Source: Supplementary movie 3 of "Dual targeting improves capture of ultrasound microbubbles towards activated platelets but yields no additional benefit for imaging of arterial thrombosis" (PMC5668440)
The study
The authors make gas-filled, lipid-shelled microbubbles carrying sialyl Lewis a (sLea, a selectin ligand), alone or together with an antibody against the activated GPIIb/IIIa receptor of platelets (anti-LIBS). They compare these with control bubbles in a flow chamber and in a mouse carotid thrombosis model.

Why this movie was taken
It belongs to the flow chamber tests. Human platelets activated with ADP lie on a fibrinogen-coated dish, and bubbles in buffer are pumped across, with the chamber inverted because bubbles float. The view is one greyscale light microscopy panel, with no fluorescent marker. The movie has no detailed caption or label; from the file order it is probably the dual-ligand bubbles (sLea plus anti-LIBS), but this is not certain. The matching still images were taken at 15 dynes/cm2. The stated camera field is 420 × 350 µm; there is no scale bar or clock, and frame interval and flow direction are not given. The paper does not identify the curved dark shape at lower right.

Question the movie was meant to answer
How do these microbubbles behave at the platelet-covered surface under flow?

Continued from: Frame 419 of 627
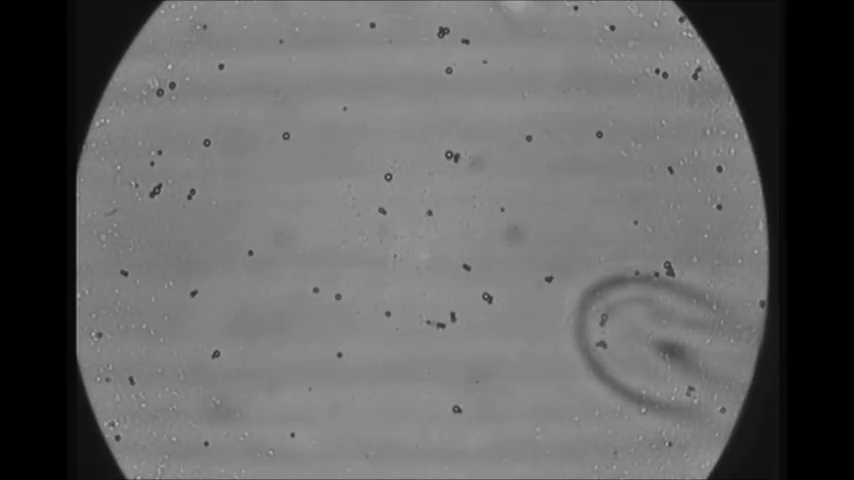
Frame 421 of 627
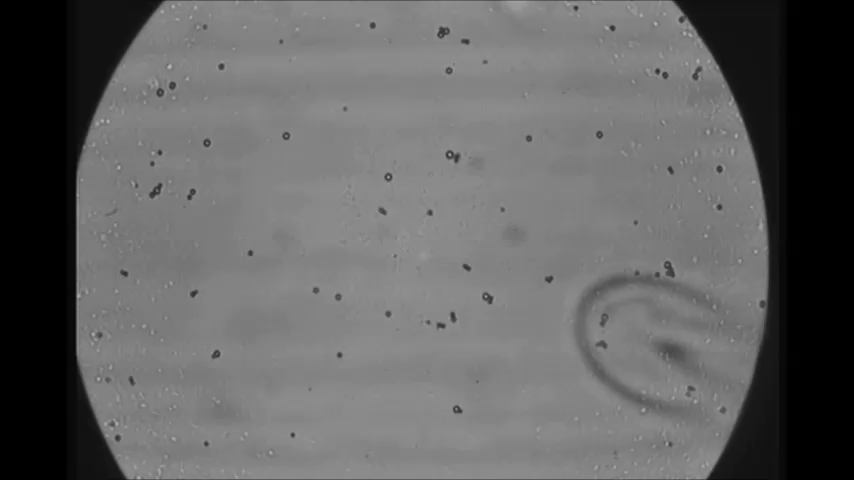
The platelet surface holds essentially every established bubble over these two frames, with no clear capture of a new bubble, loss or tumble. The mid-field ring, the low mid-field ring and the group beside the triangular cluster shift by about half a micrometre at most, which fits their slow creep but is too small to separate from a pause.

The faint streak between the small bubble and the mid-field cluster downstream of it is gone, so it was probably an unbound bubble carried past. Both bound neighbours keep their places as it clears, so their own attachments withstand the encounter. Passing close to held bubbles is therefore not enough for retention here; lasting hold probably needs bonds to the platelets, though nonspecific sticking remains possible.

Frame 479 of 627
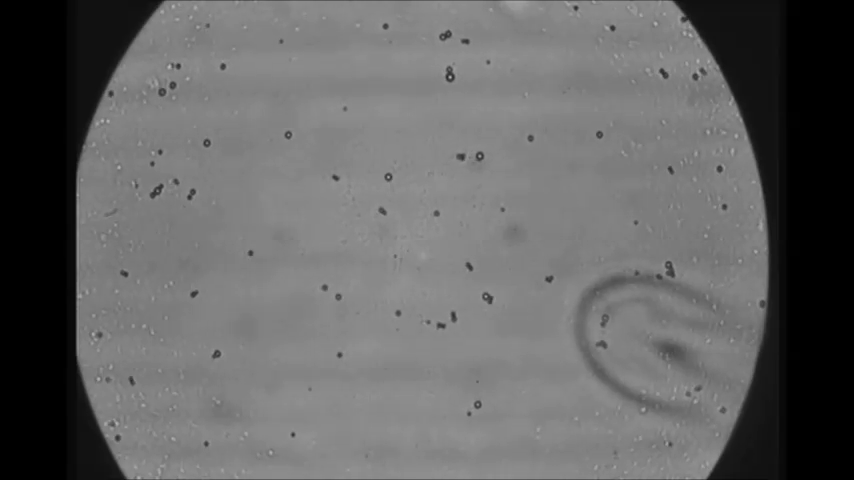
The platelet surface again shows obstruction to be only temporary: the mid-field rolling ring works past the cluster blocking it. It swings alongside, clears it in a quicker step of about 7 µm, then creeps another 5–6 µm. That final pace, roughly 0.2 µm per frame, matches its speed before it was obstructed, so turnover of its own platelet bonds probably limits it. The cluster it left behind moves only about 2 µm. The low mid-field ring likewise overtakes its small neighbour, which shifts downstream too, then slows.

At least five newcomers settle, with contrasting behaviour. A mid-field pair keeps its place and orientation for nearly the whole interval, with no bubble beside it to block it, as expected of several or longer-lived bonds. A larger bubble near the top instead meets a held single, creeps and pivots from its upstream side to lie across the flow, while the single stays fixed. Most others hold; nonspecific sticking remains possible.

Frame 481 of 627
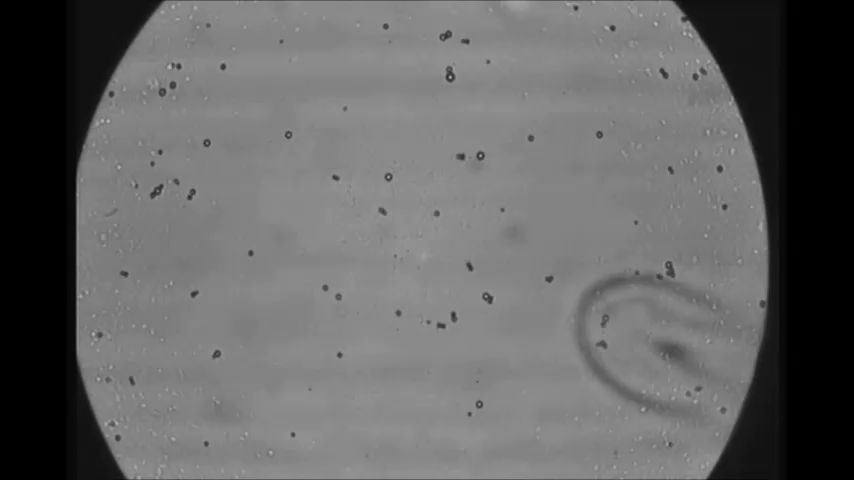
The platelet surface holds nearly every bubble over these two frames, with no clear capture, loss or tumble. The only plausible advances are in the two rings that recently got past their neighbours. The low mid-field ring gains roughly 1 µm, while the small bubble it overtook shifts by half a micrometre at most. The mid-field ring edges about half a micrometre farther from its former blocking cluster, which stays put. Both shifts are near what can be resolved, but they are downstream and fit the earlier creep, so these rings are probably still rolling on a few bonds that turn over rather than anchored.

The clusters at and inside the curved shape keep their places and orientations, as does the elongated pair near the upper rim. Several of these have slipped or pivoted before, so this stillness is a hold between steps rather than proof of arrest, and nonspecific sticking would look the same.

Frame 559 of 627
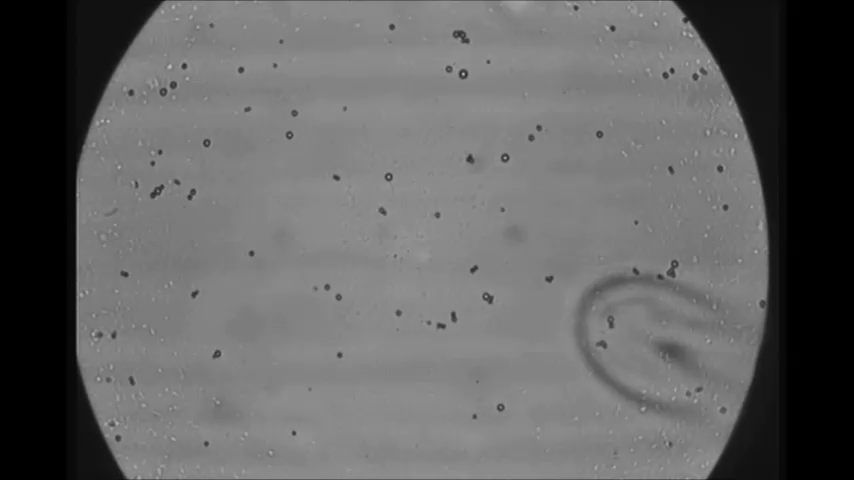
The platelet surface sustains steady rolling of bubbles freed from obstruction. The mid-field ring advances about 14 µm across open surface, still near 0.2 µm per frame, and the low ring gains about 12 µm. With nothing visible in front of them, rapid turnover of their own bonds probably sets the pace. Their former neighbours lag: the mid-field cluster creeps about 6 µm and folds into a compact form.

The larger bubble near the top finishes pivoting and leaves its held single behind, moving about 8 µm in all. A nearby group advances a similar distance until it meets a stationary pair, so contacts keep forming and failing. Near the upper rim, another pair swings across the flow and then opens a small gap, so its bubbles were only loosely joined.

At least six newcomers settle; one beside a mid-field single holds at once. Many established bubbles stay fixed, so strong and weak adhesion still coexist, with nonspecific sticking not excluded.

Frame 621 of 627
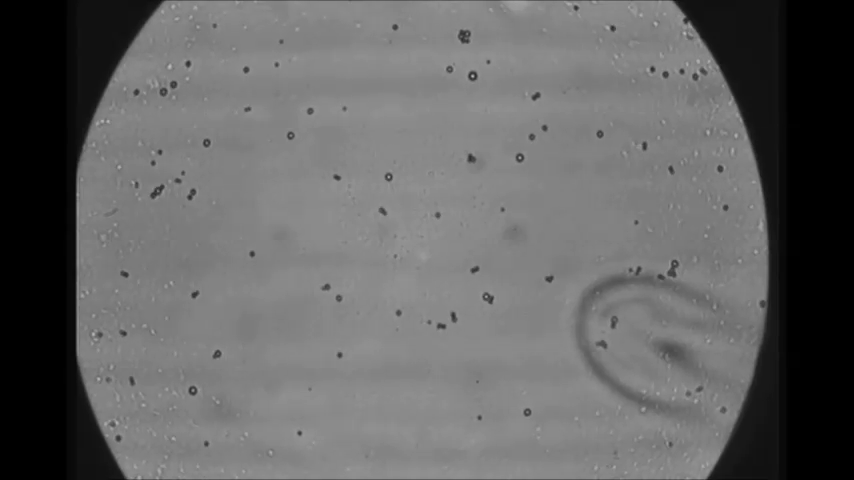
The platelet surface keeps some bubbles rolling, but one roller now brakes without any neighbour in its way. The mid-field ring gains about 8–9 µm, most of it in the first half, then slows to under half its earlier pace, probably as more bonds form or it meets denser receptors; its roughly constant rolling rate did not last. The low ring instead gains about 15 µm steadily. Two neighbouring upstream bubbles also differ: one creeps about 9 µm, the other barely 1 µm, so adhesion still varies over short distances.

Near the upper rim, the bubble freed when its pair opened creeps about 6 µm on, while its former partner stays fixed. The top group folds into a compact form, as if tumbling.

At least five newcomers settle. A large one upstream advances about 9 µm, a third of it in the first few frames, and slows as it goes. A pair swings from across the flow toward its direction while moving 3–4 µm, so capture again precedes any arrest. Most others hold; nonspecific sticking remains possible.

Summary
ADP-activated platelets on fibrinogen offer receptors to targeted bubbles that buoyancy presses against them. From other work, activated platelets display P-selectin, a receptor for sLea [PMC8677667], and the LIBS site is exposed only on active GPIIb/IIIa [PMC8699761]; selectin bonds form and break fast, while antibody bonds should last longer. Capture depends on whether such bonds form faster than drag breaks them. There is no clock, so times are frame numbers.

The platelet layer gained bubbles throughout, from roughly 40 singles and groups at frame 3 to roughly 80 at frame 621. After capture, about a quarter moved less than 2 µm, including a mid-field pair visible in the first and last frames shown; about half crept 2–10 µm and the rest farther. Some slipped or tumbled downstream. A cluster below the curved shape tumbled repeatedly and left the field by frame 207. One mid-field ring rolled more than 80 µm: it went at about 0.2 µm per frame, slowed to about half that behind a cluster from around frame 201, swung past it near frame 447, regained its pace, then slowed again by frame 621. Newcomers often crept first, and some later stopped.

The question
The movie answers it partly. It clearly shows that bubbles are captured from flow and accumulate (frames 3, 125, 319, 419, 621), and that many hold while others roll or slip. Some also pass from creep to a lasting hold: the ring just below the mid-field roller advances about 4 µm by frame 125, then stays almost fixed from frame 239 to 621. This fits transient capture followed by stronger attachment, the behaviour intended for dual-ligand bubbles.

Two sibling movies help. In movie 1 bubbles stream past and stationary objects stay near 20, as expected of control bubbles. Movie 2 accumulates bubbles as this one does (about 26 to 80), but they creep faster: a median of about 4.5 µm per 100 frames, against 1.3 here. If movie 2 is sLea alone and this is dual-ligand, the antibody mainly slows rolling rather than adding captures. That is a guess: none of the three is labelled, flow and frame rate may differ, and there is one movie of each. This movie alone cannot show which ligand acts, or that binding is specific to activated platelets.

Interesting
1. Adhesive state varies between neighbours and switches both ways. Two similar adjacent rings diverged, one nearly stopping, the other rolling; the low ring held until about frame 150, then travelled over 80 µm. The divergence is clear; uneven ligand density or platelet cover is a guess. Labelled P-selectin and active GPIIb/IIIa, imaged beneath tracked bubbles whose ligand is also measured, would separate these.

2. Held bubbles delay others without securing them. Arrivals pause, pivot and usually pass (frames 201–479). I am fairly sure of obstruction, less sure of any bubble-to-bubble adhesion. Varying bubble concentration, with ligand-free bubbles added, would test whether neighbours increase retention.

3. Clusters appear within one or two frames, without established bubbles leaving (frames 125 and 241), so they probably joined upstream. Shell adhesion or bridging by shed platelet material is possible, but this is a guess. Imaging the bubble suspension before and after platelet contact, with a platelet-membrane label, would test it.

